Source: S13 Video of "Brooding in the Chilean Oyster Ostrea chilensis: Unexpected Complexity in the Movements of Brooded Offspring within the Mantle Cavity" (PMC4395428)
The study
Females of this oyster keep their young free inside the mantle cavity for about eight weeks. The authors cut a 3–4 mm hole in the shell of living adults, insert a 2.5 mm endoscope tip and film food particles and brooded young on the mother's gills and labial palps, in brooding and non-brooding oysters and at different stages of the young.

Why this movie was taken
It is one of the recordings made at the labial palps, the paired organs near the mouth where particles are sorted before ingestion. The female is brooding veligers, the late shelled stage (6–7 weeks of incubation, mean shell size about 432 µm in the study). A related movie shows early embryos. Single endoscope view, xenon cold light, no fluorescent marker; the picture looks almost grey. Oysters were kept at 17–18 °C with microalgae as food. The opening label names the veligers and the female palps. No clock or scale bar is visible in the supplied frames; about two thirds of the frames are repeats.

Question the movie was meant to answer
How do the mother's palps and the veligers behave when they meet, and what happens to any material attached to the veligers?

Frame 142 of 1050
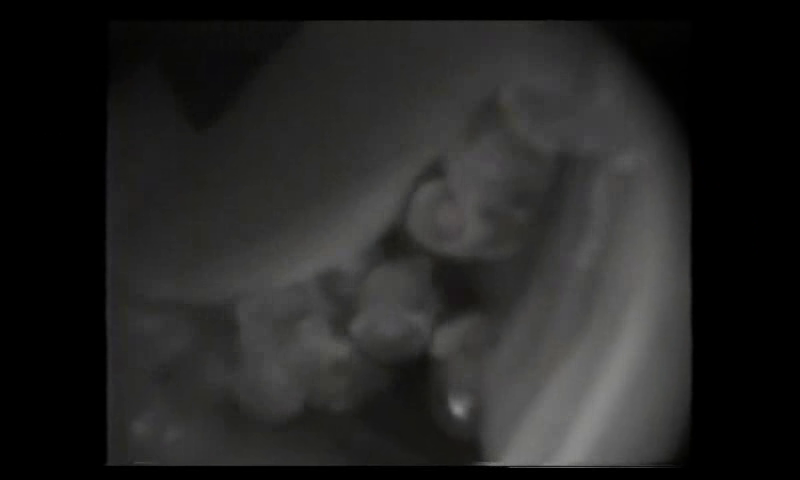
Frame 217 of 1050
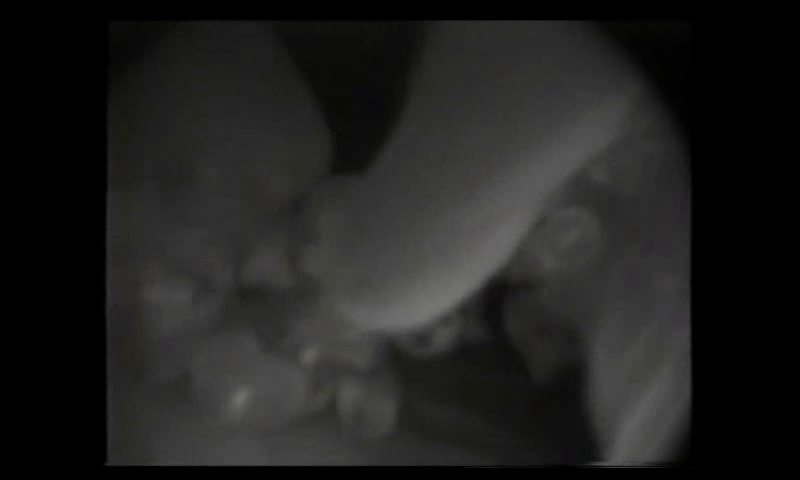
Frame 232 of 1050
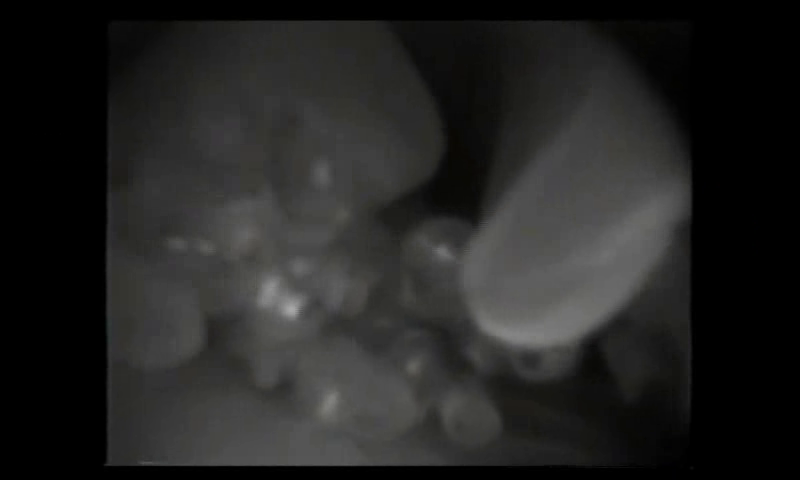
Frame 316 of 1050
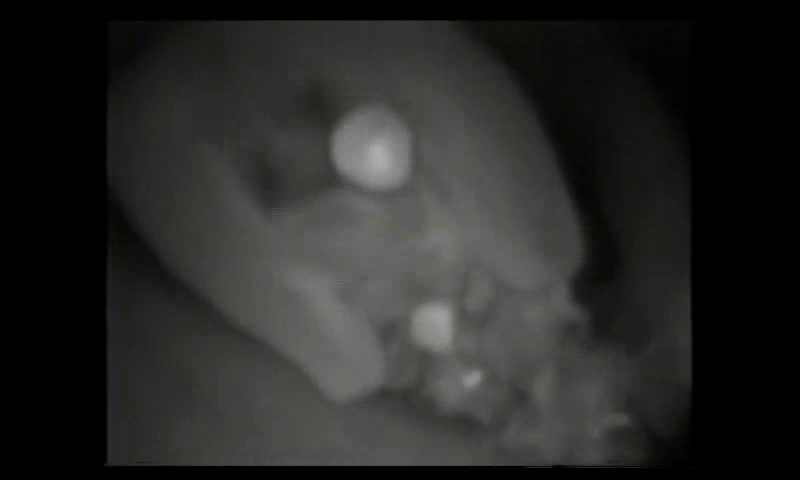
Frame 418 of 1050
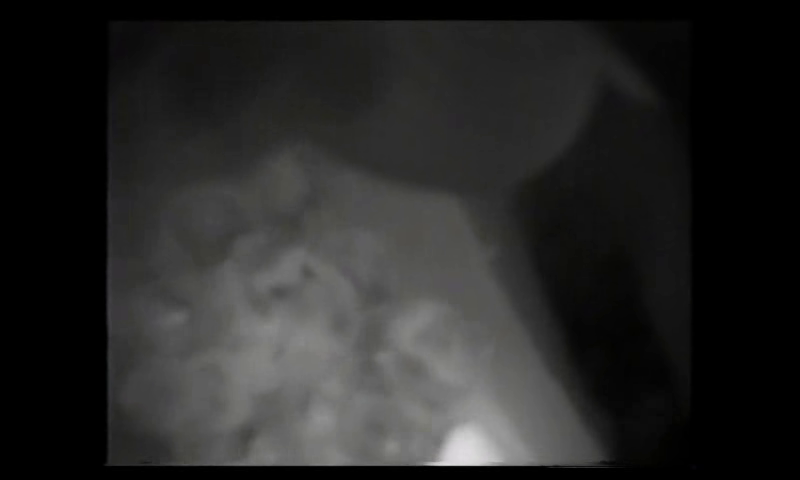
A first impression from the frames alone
One bright, block-to-wedge form recurs through the movie, so the best 'shed material' candidates may be veligers with the velum out. Seen: bodies of near-veliger size alternate between a bright disc, a block and a wedge, often with a dimmer part attached (60-90, 316, 539-604, 689-748, 928). Most other young are dim and ringed. The authors' label at 604-629 calls the bright form an extended velum. Inference: brightness and angularity may report velum state. Only a few larvae at a time would then be open while handled, most would be closed, and the pieces that part at about 77-109 and 903-911 would be active larvae instead of cleaned-off debris. This bears directly on the question the movie was made to answer.

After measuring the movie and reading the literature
Bright blocks are oyster larvae with swimming organs out
The bright discs, blocks and wedges at a brooding oyster's palps are mostly her larvae with the swimming organ (velum) pushed out and seen from different angles, so the two pieces seen parting from the clumps are probably larvae and not waste; the paper's own label and drawing already show larvae with the velum out there.

Late oyster larvae swim with a velum, a ciliated disc pushed out of the shell. The first reader noticed bright discs, blocks and wedges among dim ringed young at the mother's palps, and suspected larvae with the velum out where one might expect shed material.

Limits first. No cilia or valve edge is resolved on the pieces that part, and no larvae of known state were filmed in this light. Swimming is not shown either: the bright end leads in 15 of 16 frames, but while one piece moves 48 px right, its former clump moves 61 px right, and an unrelated faint body drifts right faster still.

The forms themselves are real. After a cut at 511/513, one body turns twice: a bright disc with a central spot becomes a slab on a dim body (513-539), and later a cap becomes a disc and then a wedge (645-693). The stretch around the authors' label is continuous (591-619). The cap is 1.5-1.7 times as bright as its own body in 4 of 4 measured frames. A disc on a translucent shell, seen from changing angles, explains this.

Free veligers in S10 show the same white wedges, slabs and discs on clear shells, and S9 has similar larvae at the palps. Embryos in S12, without a velum, are uniformly white. The sphere at 281-511 could be such an embryo, but becomes blocky at 479-509.

Two partings were examined. The wedge at 77-99 follows from the bright block at 57-69. The pear-shaped body at 903-985 probably follows from the bright wedge at 829-841, though it dims and merges with the clump at 845-865. Both are therefore probably larvae, 2 of 2 events in one movie. Thin strands at 453-469 may be mucus, so cleaning is not disproved.

The broader inference fails. An apparent velum plate at 841 measures 83, a shell glint 141, so brightness does not report velum state, and 'few open, most closed' cannot be read here.

The paper holds the main point: the label 'Extended Velum', Fig 1 with velum-out veligers at the palps, and text on rotating and swimming there. Fig 11 shows a countercurrent carrying veligers from the palps, which could explain the drift. What remains is a modest caution about what parts in this movie; no search result reported it. Filming isolated open and closed veligers through the same endoscope would settle it.

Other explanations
1. Mucus or food lumps being cleaned off (about 15% for each parting piece, under 3% for the labelled body): for, the paper says veliger aggregations are separated from mucus at the distal palps, thin strands appear at 453-469, and the motion fits passive drift; against, bright-and-dim two-part shape and probable origin in bright-capped bodies.
2. Retarded or dead opaque embryo (about 20% for the sphere at 281-511, under 3% for the two-part bodies): for, S12 embryos are smooth and white, and discs are smaller than ringed young; against, blocky outline at 479-509 and two-part form.
3. Specular glint or nearness to the lamp: real for small spots (141 at 841); not enough, since cap and own body differ at nearly the same distance.
4. Closed veliger turning a bright shell face (about 7%): against, S10 shows the bright part projecting beyond a clear shell.
5. For the motion only: maternal countercurrent or local flow carrying everything (at least as likely as swimming; Fig 11).

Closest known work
PMC4395428 (opened): same animals and movie; labels and draws veligers with extended velum at the palps and says they swim and rotate there. Left as new: only the identity of the 2 parting pieces as probable larvae.
PMC4117565 (opened, passages): percentage of gastropod veligers with extended velar lobes; same kind of measure, other mollusc, in glass vessels under salinity stress.
PMC4282732 (opened, passages): brooded shipworm larvae with cap-like velum and velum retractors; anatomy only.
PMC3867405 (search abstract only, not opened): Crepidula veliger swimming.

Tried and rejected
Active velum-first swimming: bright end leads in 15 of 16 frames, but clump and neighbours drift the same way, so withdrawn as evidence. Fixed-threshold segmentation mixes palp edges, glints and larvae and was not used for counts. Automatic tracking jumps to a glint at 601; the gap was checked by eye. I first took the ringed body at 809-829 to become the plate-bearing body at 837; every decoded frame shows two larvae. The bright/dim split of the parting bodies is weak because it has no control body. No open/closed count and no absolute speed (no clock or scale).

